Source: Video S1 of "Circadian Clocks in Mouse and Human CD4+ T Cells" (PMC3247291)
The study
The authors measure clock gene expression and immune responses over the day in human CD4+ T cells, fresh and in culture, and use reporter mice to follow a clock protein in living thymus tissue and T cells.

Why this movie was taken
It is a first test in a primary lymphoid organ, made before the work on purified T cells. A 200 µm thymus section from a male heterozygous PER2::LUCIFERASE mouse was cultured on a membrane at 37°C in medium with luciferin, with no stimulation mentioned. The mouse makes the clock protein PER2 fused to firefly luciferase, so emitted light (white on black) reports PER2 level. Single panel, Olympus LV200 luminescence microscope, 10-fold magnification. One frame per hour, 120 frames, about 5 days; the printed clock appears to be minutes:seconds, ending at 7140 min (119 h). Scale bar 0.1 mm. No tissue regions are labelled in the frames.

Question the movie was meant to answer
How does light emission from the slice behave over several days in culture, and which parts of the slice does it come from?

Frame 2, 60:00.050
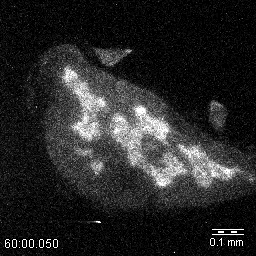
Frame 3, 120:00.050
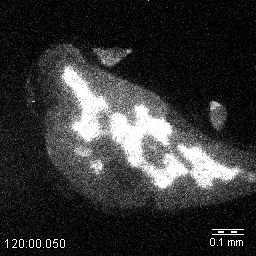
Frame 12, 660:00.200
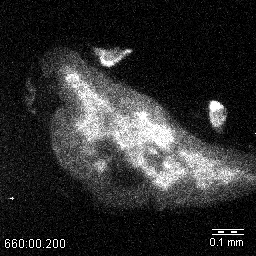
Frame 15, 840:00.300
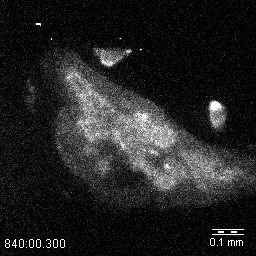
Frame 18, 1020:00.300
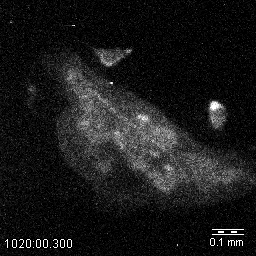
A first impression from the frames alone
Island-to-surround contrast depends on cycle direction: crisp when rising, blurred when falling. Seen: when the islands are at a similar middle brightness, the surrounding tissue is bright and island borders are blurred on the falling limb (frames 12-18), but the same islands stand out sharply from dark surroundings on the rising limb (frames 24-29). The surround then brightens again by frame 35, so it had not simply died. A weaker version recurs: borders are soft with a visible outer margin while falling (frames 43-48), and patches are more distinct with a dimmer margin while rising (frames 52-56). If two compartments cycled in the same phase with fixed proportions, contrast would not depend on direction. Inference: the surrounding tissue may lag the islands by a few hours, which together with the later fragments and arc would give an inside-to-outside phase order. The notes treated slice compartments as roughly one phase and explained blurring by scatter or contraction. Those remain possible, as do permanent partial cortical loss after the first wave and a slower decay of slice-induced PER2 in cortex.

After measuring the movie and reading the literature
Outer thymus glow trails inner glow by hours
In one living mouse thymus slice, the dim outer tissue also brightens and fades in a daily rhythm, and from the first low point until the second low point it turns about one to three hours later than the bright inner islands.

A thymus has a dim cortex around bright medullary islands. The first reader noticed that, at similar island brightness, the surround looks bright while light is falling and dark while it is rising. In this one slice that is real. At nearly equal, unsaturated island light, the bottom flank was 24% of the island at frame 15 (falling), 12% at 27 (rising), 33% at 45 (falling) and 23% at 52 (rising). The same down-up-down pattern appears in 19 of 20 surround tiles, in 3 of 20 when I simulate tissue with one phase, and in none when that tissue also decays.

The light pattern is a delay. Trough 1, crest 2 and trough 2 are all more than half an hour late in 16 of 20 tiles, with medians of 2.0, 1.8 and 2.7 h. Against unsaturated island-edge pixels, a stricter reference, this is 12 of 20 and 1.6, 1.0 and 2.3 h. Both simulations give none. Scatter follows the islands and hides delay rather than making it.

Several results narrow the claim. There is no lag at the first crest, and only 9 of 20 tiles are late at the third, with 6 early. The ratio does not rise again by frame 67 in 16 of 20 tiles. An unregistered left box disagrees at crest 2 because the tissue edge retreats. So this is a lag seen from roughly 20 to 52 h, not a lasting order. It levels off away from the island border, and enclosed dark patches are late too, so an outward wave is not shown, although loose fragments lag more.

The cause is untested. Outer cells may truly turn PER2 later, or recover more slowly after slicing. But the Methods give 200 nM luciferin, and scarce luciferin delays apparent timing by about 2 h in fibroblasts. It should flatten the outer rhythm; the bottom flank is less flat than predicted, but the top flank and fragments are flatter, so this rival stands. Capsule or fat could be the source.

The paper's only figure of this experiment plots whole-slice counts, and the text says cortex is almost not rhythmic. The movie shows a dim but visible outer rhythm. Regional rhythms are known in kidney slices and phase waves in the SCN; I found no regional timing for thymus. A second slice, raw counts, saturating luciferin and cell markers are needed.

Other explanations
1. Scatter or blur alone: about 2%. Haze over agar keeps near island phase (+0.4 to 0.7 h) at a steady 6%; same-phase simulation with haze gives 0 of 20 tiles late at all three points.

2. Display saturation or clipping: about 3% for the loop, because matched frames are unsaturated. It does inflate crest-2 lag.

3. Contraction or registration: about 5% as sole cause. The simulated contraction does not reproduce it, and the raw bottom box agrees, but the raw left box does not at crest 2.

4. Cortical loss or decay in the same phase: cannot explain it alone. It makes trough 1 late (median 0.4 h) but crest 2 early (14 of 20 tiles), and never lets the ratio recover at f45 (0 of 20 against 19 of 20 in the movie). Real loss does add on: left ratio reaches 0.38 of its start by f88.

5. Reporter chemistry: about 30-35%, the main open rival. Methods state 200 nM luciferin, possibly a misprint. PMC5117186 reports about 2 h later apparent PER2::LUC phase at low luciferin in fibroblasts, not SCN, without changed protein. It predicts a damped outer rhythm. My amplitude test is split (approximate linearisation): low-pass prediction crest2/trough1 2.7; observed bottom 5.3, left 3.4, distant ring 3.4 (against the rival); top 2.0 and fragments 2.0-2.2 (compatible with it). Its timing fit is good (r 0.96-0.99, tau 3 h).

6. Capsule, fat or other stroma in place of cortical thymocytes or epithelium: open; no markers.

7. A slower first recovery after slicing in outer tissue: open, and fits the onset at trough 1 and fading by crest 3.

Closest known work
Nearest opened: PMC5544761 (opened, passages): PER2::LUC kidney slices, cortex and medulla both rhythmic, medulla higher amplitude. Same kind of regional comparison; different organ; no phase lag in the passages read.

PMC3162606 (opened, passages): rat SCN slices show an inner-to-outer phase wave with about 5 h maximum difference. Same kind of regional timing order; a coupled brain network rather than thymus.

PMC5117186 (opened, passages): low luciferin delays apparent phase about 2 h in fibroblasts; technical rival.

PMC3247291 (opened, passages): same movie, brightness by region, no regional timing.

PMC4759822 (abstract only, not opened): SCN phase waves.

Left as new: a 1-3 h outer-tissue delay in one thymus slice, and a visible outer rhythm the paper describes as almost absent. Nine searches found no regional thymus timing.

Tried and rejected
Unregistered phase maps: edges dominated by retreat. A continuous outward wave: lag levels off beyond 10 px. A stable lag in all cycles: rejected, absent at crest 1, mixed at crest 3. My earlier use of amplitude to argue against luciferin limitation: weakened, since the top flank and fragments go the other way. One script stopped part-way on the left-arc trace; the remaining tests were rerun in a check. The scale bar was not used for distances.

